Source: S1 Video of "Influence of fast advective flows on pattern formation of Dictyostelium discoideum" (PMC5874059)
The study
The authors put starved, chemotactically competent D. discoideum amoebae (strain AX2-214) in a straight channel (2 mm wide, 50 mm long, about 0.1 mm high), where they settle on the substrate. They ask how buffer flow, which can carry away the extracellular signal cAMP but not the attached cells, affects signalling between cells, and compare with simulations.

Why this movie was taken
It is the no-flow reference (imposed flow velocity 0). The channel is seen from above, at low magnification, in dark field. Top row: original images. Middle row: difference between images three frames apart, band-pass filtered (about 0.3 to 3.5 mm). Bottom row: local phase at each pixel (Hilbert transform), colour bar -π to π. There is no fluorescent marker: brightness reflects cell shape, elongated cells differing from round ones, an indirect readout of cAMP. Images were recorded every 20 s; the printed clock (h:min, apparently time since starvation began) runs from 3:44 to 6:30. Scale bar 2 mm.

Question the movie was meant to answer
How does the signal behave in space and time across the cell layer when no flow is imposed?

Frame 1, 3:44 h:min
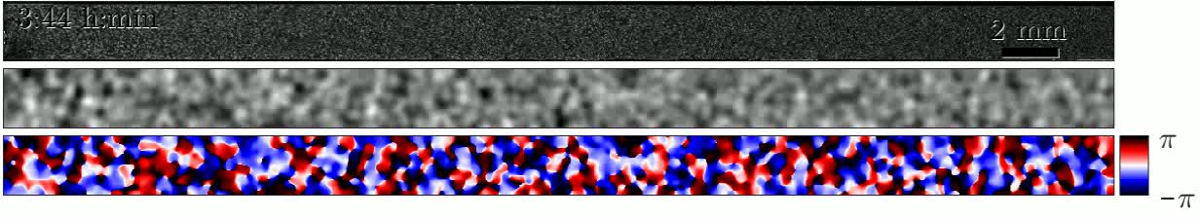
Starved Dictyostelium amoebae lie as an attached layer on the channel floor, coupled only by the cAMP they release into the thin liquid above them. Other work has shown how the relay runs: cAMP binds the receptor cAR1, adenylyl cyclase A makes more cAMP, and the cell secretes it and stimulates its neighbours. The cell then adapts and turns refractory while secreted and membrane-bound phosphodiesterase clears the signal. This excitable cycle, typically repeating every several minutes, can carry waves through the layer, and cells elongate and crawl up each passing gradient, which is why dark-field brightness can report it. Without imposed flow, cAMP moves essentially by diffusion and is removed by degradation, so this run tests what pattern the cells generate by themselves.

At 3:44 the layer shows no collective signalling. The cells are spread evenly, with no streams or mounds, and shape changes appear only as weak, irregular patches a fraction of a millimetre across, with neighbouring patches at unrelated phases. The filter and phase transform would give such a mosaic from random cell motion alone, so these patches need not be cAMP pulses. Probably the cells are still building up receptor and cyclase, or their pulses are too weak or local to recruit neighbours.

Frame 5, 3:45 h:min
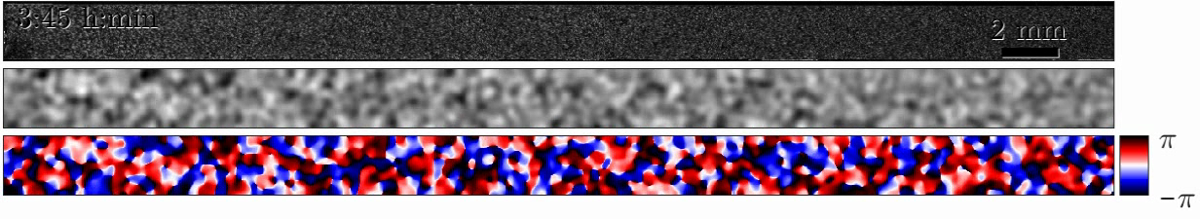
The cell layer still shows no collective cAMP signalling: over roughly a minute, the patches of shape change come and go without any of them growing, travelling or recruiting their neighbours. A patch can be followed through two or three images about 20 s apart, its phase advancing steadily, but little of the pattern is left after 80 s, whereas a relayed pulse takes minutes to rise, adapt and recover. This favours the earlier reading that they come from uncoordinated pseudopod activity and image noise rather than from cAMP pulses, since subtracting images 60 s apart stretches any brief shape change to about this length. In other Dictyostelium layers, waves move at a few hundred micrometres per minute, so a front here should have advanced by a few tenths of a millimetre as a continuous band, and none appears.

The cells also remain evenly spread, so there is no sign of chemotactic gathering. Some may already be releasing cAMP, but probably too little to push their neighbours past the relay threshold; this readout would miss such weak signalling, and the interval is too short to exclude slow or rare pulses.

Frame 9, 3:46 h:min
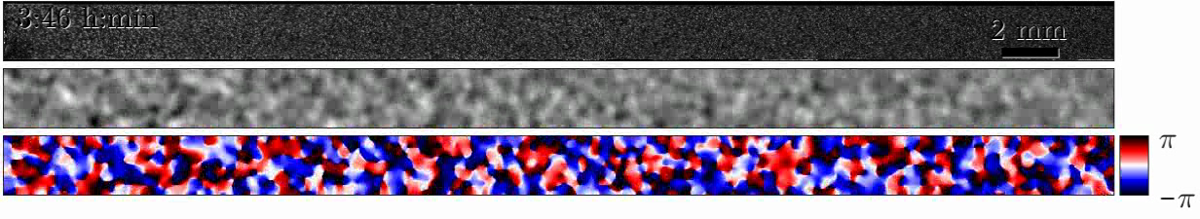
The layer still shows no relayed cAMP wave, but one group of cells, roughly a millimetre across and right of mid-channel, changes shape in near-unison. Its phase advances smoothly from negative through zero to positive over about 80 s while its outline roughly holds over the last 40 s.

These cells could be a local, subthreshold signalling group, sharing a small cAMP rise that dies out before it recruits neighbours. The evidence is weak, though: their brightness change is no stronger than the surrounding fluctuations and soon fades, and no band spreads from them. Subtracting images 60 s apart also favours phase cycles of about three minutes even in random motion, faster than typical cAMP pulsing. A pacemaker should fire again at this site after several minutes and send fronts outward. For now, the cells remain evenly spread and uncoupled across the channel.

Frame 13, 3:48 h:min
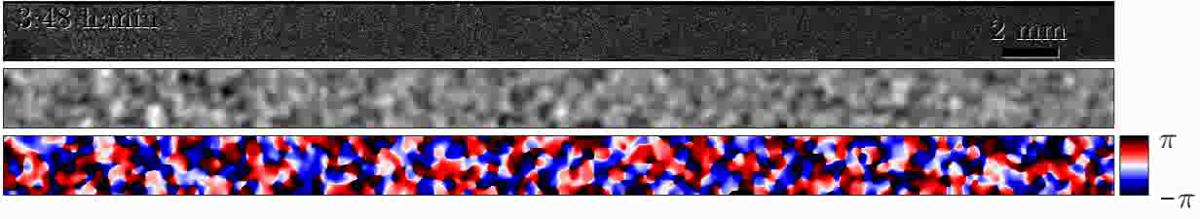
The layer still carries no relayed cAMP wave. Near one side wall in the left part of the channel, a group of cells a little over half a millimetre across brightens together over the last 20 to 40 s, giving the strongest local shape-change signal here. Just to its right, a strip of cells about 2 mm long advances fairly smoothly in phase from near -π to about zero over roughly 80 s, though with weak amplitude.

These cells may share a small cAMP rise, but chance overlap of individual shape changes, made smoother by the filtering and the 60 s differencing, could look the same. Neither patch sends out a front, and the group right of mid-channel noted earlier has recruited no neighbours, though it is too soon to expect a second pulse there.

The cells probably remain below the relay threshold. The fainter cell texture at 3:48 is likely video compression rather than a shape response.

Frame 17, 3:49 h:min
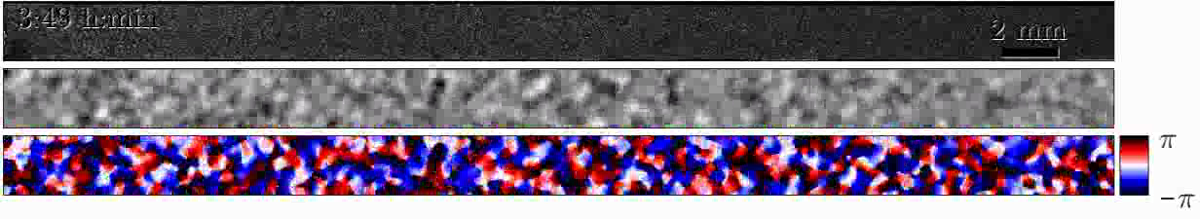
The layer still shows no relayed cAMP wave. The group of cells near the side wall that gave the strongest signal at 3:48 loses it over about a minute, and the cells around it never brighten in sequence. The strip beside it also breaks up into patches of mixed phase. A relayed pulse should have spread outward as the first cells adapted, so these look more like chance overlaps of individual shape changes than signalling centres. Their persistence is weak evidence too, because 60 s differencing stretches any single shape change over about three images.

A nearby patch passes from about zero phase toward π over roughly 80 s, again without spreading. Smooth local phase advance therefore seems common in this unsynchronised layer and is not a sign of cAMP by itself. Any cAMP being released is probably degraded or diluted before it triggers neighbours, but slow, infrequent pulsing remains possible over so short a time.

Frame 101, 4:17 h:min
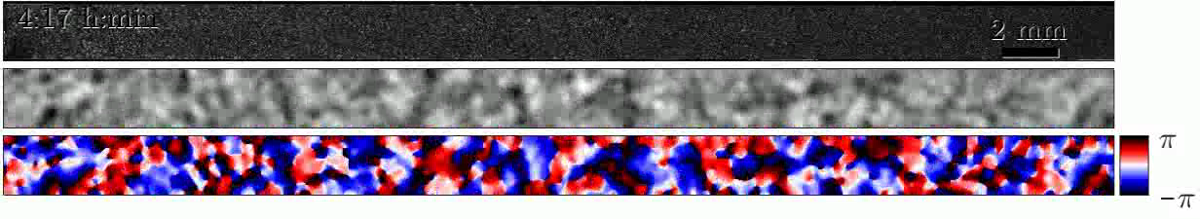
The amoebae begin to relay weak cAMP waves, mainly in the right half of the channel. From about 4:10, shape changes averaged across the channel width drift steadily toward the right end at roughly 0.3 mm per minute, most clearly in the right third, and they are followed by a second band before 4:17. Half an hour earlier no direction was favoured. The signal is still so weak and ragged that single images look like a mosaic, so the front shows in its travel rather than in its outline.

The patches themselves have grown by only about a fifth, but the cells now tend to return to a similar phase after about three minutes, where before they lost it within 80 s. Slower, longer-range shape changes that also travel are better explained by relay than by greater motility alone. In other work, starving cells progressively raise cAR1 and adenylyl cyclase A, so more cells can now probably be pushed past the relay threshold by a neighbour. The left third shows no favoured direction and probably relays only locally, if at all.

The amoebae remain evenly spread, with no streams or mounds, so the first waves precede any visible chemotactic gathering.

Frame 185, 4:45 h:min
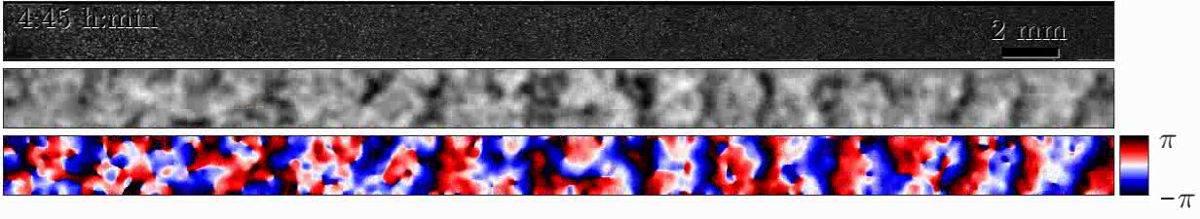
The cells now relay cAMP as clear travelling waves, strongest in the right half of the channel. Their shape changes form bands spanning most of the channel width, about 2.5-3 mm apart, whose arcs mostly bow rightward. Phase falls toward the channel end while each site's phase advances with time, so the waves run that way, at roughly 0.4-0.5 mm per minute, similar to waves in other Dictyostelium layers. Each site repeats after a little over 6 min, down from nearly 7 min at 4:20, within the 5-10 min reported for cAMP relay (PMC4938087).

The left half is not silent. A front about 16 mm from the left end also crosses the channel and runs rightward, and further left the cells cycle with the same 6 to 6.5 min rhythm in small, disordered arcs. Since about 4:20, some three dozen points along the channel, where all phases meet, have stayed put for ten minutes or more, where almost none lasted before 4:05. Wave ends pivot at such points, so broken early fronts have probably curled into many small spirals.

Probably rising cAR1 and adenylyl cyclase A let more cells pass the relay threshold. The amoebae remain evenly spread, so signalling has become organised before any visible aggregation.

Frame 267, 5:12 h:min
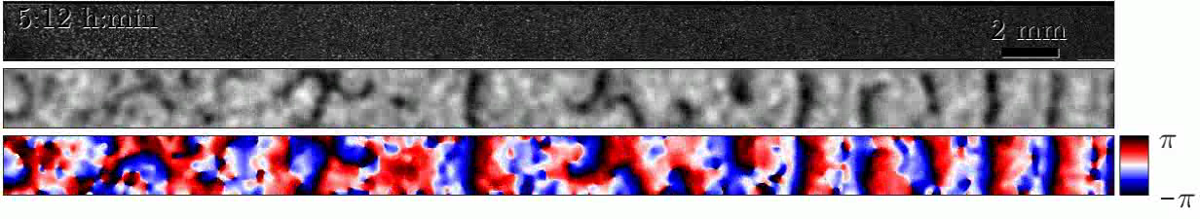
The amoebae now relay cAMP in a regular, repeating rhythm. In the right third of the channel, nearly straight bands of shape change span the channel width, about 2.3 mm apart. They still run toward the right end at about 0.4 mm per minute, and each site repeats its cycle about every six minutes, strengthening the case for cAMP pulsing. The bands are sharper than at 4:45, so neighbouring cells probably respond more uniformly, though the 60 s differencing limits how narrow a band can appear.

Full-width fronts also pass left of mid-channel, about 3 mm apart and at about 0.5 mm per minute. They start about 14 mm from the left end, where waves now leave in both directions. Elsewhere in the middle and left, arcs and partial rings end freely inside the channel, and their ends pivot about the same points cycle after cycle, as the tips of spiral waves do. One such tip lies close to mid-channel and has held its place for the whole interval; waves leaving it to the left meet the rightward fronts and both stop, as expected when each runs into refractory cells.

The number of lasting tips has fallen from about 36 to 21, mostly by losses from mid-channel rightward, so tips there have probably annihilated in pairs or been overrun by passing waves. The layer remains evenly spread, without streams, so repeated waves have not yet visibly gathered the cells.

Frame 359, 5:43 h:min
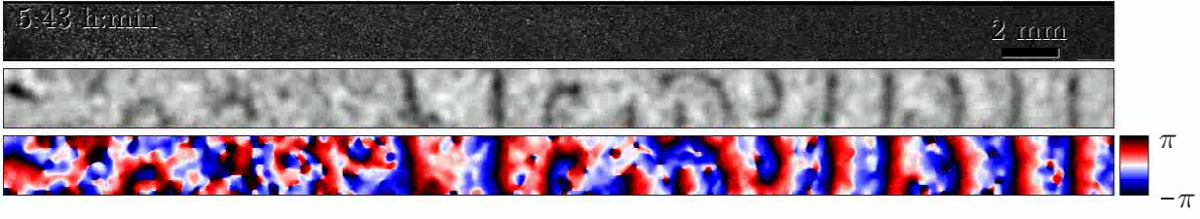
The amoebae now relay cAMP coherently over roughly the right two-thirds of the channel, up from the right third at 5:12. Fronts there run mostly rightward and each site repeats after about 5.5 min. Fronts left of mid-channel travel at about 0.5 mm per minute, about 3 mm apart, against about 0.4 mm per minute and 2.1 mm at the right; a shared rhythm with regional differences in excitability would explain this.

A spiral wave sits near mid-channel: a hooked front curls around a free end and reappears at almost the same place every cycle, as it has since before 5:12. It sends waves both ways. Those going left travel little more than a millimetre before they meet the fronts from further left, and both vanish on the refractory cells between them. Near one side wall, cells just ahead of a front fire early, and the front absorbs their arc and straightens, a merger of the same kind.

The left third looks patchy but keeps time. About eleven tips lie within 13 mm of the left end, and waves spread both ways from a site about 10 mm from it, so the arcs there stay small because they soon collide. The fronts left of mid-channel start about 14 mm from the left end, beside the last of these tips. The layer shows no streams, though cells in the left third have become very slightly uneven since about 5:40.

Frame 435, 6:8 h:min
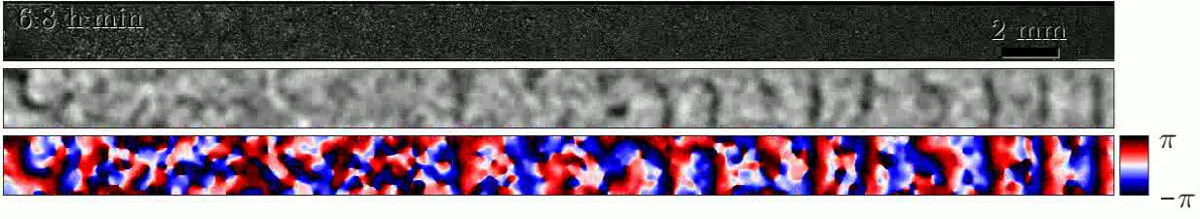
The amoebae begin to gather in the left part of the channel. Between about 7 and 10 mm from the left end, bright clusters of cells separated by darker gaps have emerged gradually since about 5:45, and by 6:08 the layer there is clearly uneven while the rest stays smooth. The clusters lie where spiral tips turned earlier, as expected if cells crawl toward the places their waves come from. In the same stretch, shape changes have become a fine, poorly coordinated mosaic. Cells that are clustering probably no longer form a continuous relaying layer, and their crawling adds unrelated brightness changes, so lost signalling cannot be told from a lost readout.

Fronts fill about the right 60% of the channel. Left of mid-channel they now first appear about 15 mm from the left end, roughly a millimetre further right than before, as the disordered stretch expands. They run at about 0.45 mm per minute and lie about 2.5 mm apart; near the right end the figures are about 0.36 mm per minute and 2 mm. The rhythm has quickened slightly, to 5.2-5.5 min, so each wave probably meets cells with less time to recover and travels more slowly.

The spiral near mid-channel still turns, and its small arc enlarges over about two minutes. At the far left end, a curved wave returns each cycle and runs out toward the channel end, opposite to the main fronts.

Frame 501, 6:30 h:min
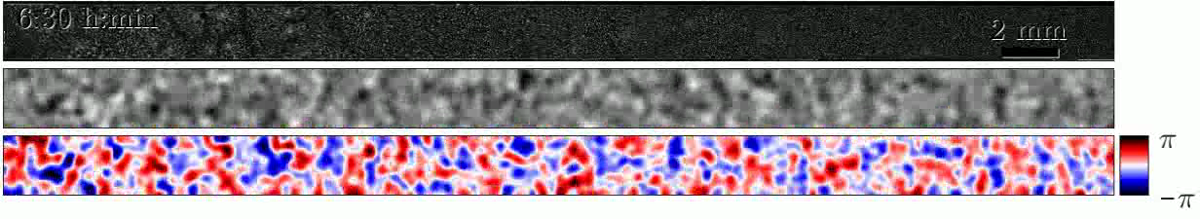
The amoebae gather further in the left part of the channel. The clusters seen at 6:08 have become brighter and the dark, branching gaps between them wider and continuous, over about 6 to 13 mm from the left end, while the layer in the middle and right stays smooth. The gaps are probably left as cells draw together, and the clusters sit on the sites where spiral tips turned up to about 5:50: cells over the ten tips mapped in this stretch are clearly brighter than the surrounding layer, which displacing the tip pattern along the channel does not reproduce. The spirals therefore seem to have set where cells gather. Gathering here also argues against low excitability; these cells probably signal over short distances, in waves too small or disordered for this readout.

To the right, fronts still run rightward but weaken and break into fragments toward the end. They move at about 0.35 mm per minute and lie about 2 mm apart, with a rhythm near 5.3 min. Left of mid-channel they have slowed from about 0.45 to 0.4 mm per minute. The mid-channel spiral is last seen clearly at about 6:15. The curved wave at the far left end, still running toward that end, is present at 6:26.

The loss of extreme phases is confined to the last three images, the same number as the spacing of the subtraction, so it is an end-of-record effect and does not show that signalling stopped.

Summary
Starved amoebae form an excitable layer. In known Dictyostelium biology, a cell that senses cAMP through cAR1 makes and secretes more, then adapts while phosphodiesterase clears the signal, so pulses pass from neighbour to neighbour. Here cell shape reports this only indirectly.

From 3:44 to about 4:05 the cells were uncoordinated. From about 4:10 weak waves ran rightward, first in the right half, and by 4:45 clear bands spanned the channel. By then some three dozen lasting points, about which wave ends pivoted, had formed along the channel: small spirals. Those in the right half thinned out, leaving long trains of parallel fronts over the right two-thirds by 5:43, while about eleven stayed crowded in the left third. The rhythm quickened from nearly 7 min at 4:20 to about 6 min at 5:00 and 5.3 min by 6:20. Cells in the left third began to gather from about 5:45, in clusters at the former spiral tips, and order was lost there first. Rising receptor and cyclase levels probably drove the onset.

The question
Without imposed flow, the cells organise themselves from unsynchronised activity into spirals and periodic travelling waves. Fronts move at about 0.35 to 0.5 mm per minute and lie roughly 2 to 3 mm apart. The layer is not uniform: waves leave several sites in both directions, notably about 5, 10, 14 and 20 mm from the left end, and vanish where they meet, for example just left of mid-channel. From there to the right end nearly all fronts run rightward. The movie answers the question clearly for timing, rhythm, spacing and the main sources once waves are established. It leaves open how the first waves started and why most ran rightward. cAMP is not measured directly. In a companion run with slow flow (0.5 mm per minute), planar fronts instead enter from the left end and sweep the whole channel. The phase pattern in the last minute at 6:30 is unreliable.

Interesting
1. Cells gather where spiral tips turned. Ten mapped tips in the left part lie on later clusters, far better than displaced patterns do, but tips further right show no such clusters by 6:30. Crowded spirals, higher density or faster development at the left could all favour early gathering. I am fairly sure of the coincidence, less of the cause. In models, the initial properties of few cells set where spirals form (PMC2699541). Tracking cells with a cAMP reporter such as Flamindo2, at known densities, would test it.

2. Waves slow as the rhythm quickens at fixed sites: left of mid-channel from about 0.5 mm per minute at 5:43 to 0.4 at 6:22, with spacing falling from 3 to 2.2 mm. Near the right end spacing shrinks from 2.4 to 2 mm but speed hardly changes. Waves following closely may run over less recovered cells. I am fairly sure of the trend. Replicates and phosphodiesterase mutants would test it.

3. Fronts run rightward over most of the channel from the start. Later, the region around the mid-channel spiral cycles slightly faster than the right end (5.2 against 5.5 to 5.7 min), and faster centres are known to entrain slower regions (PMC4938087), which would sustain the direction. It does not explain the first waves; a developmental or density gradient or slight residual flow could. Spiral tips in the right half drift rightward by about a millimetre in 105 min, while the mid-channel tip and several left tips hardly move. My confidence in any one cause is low. Tracer beads and reversing the channel would separate them.

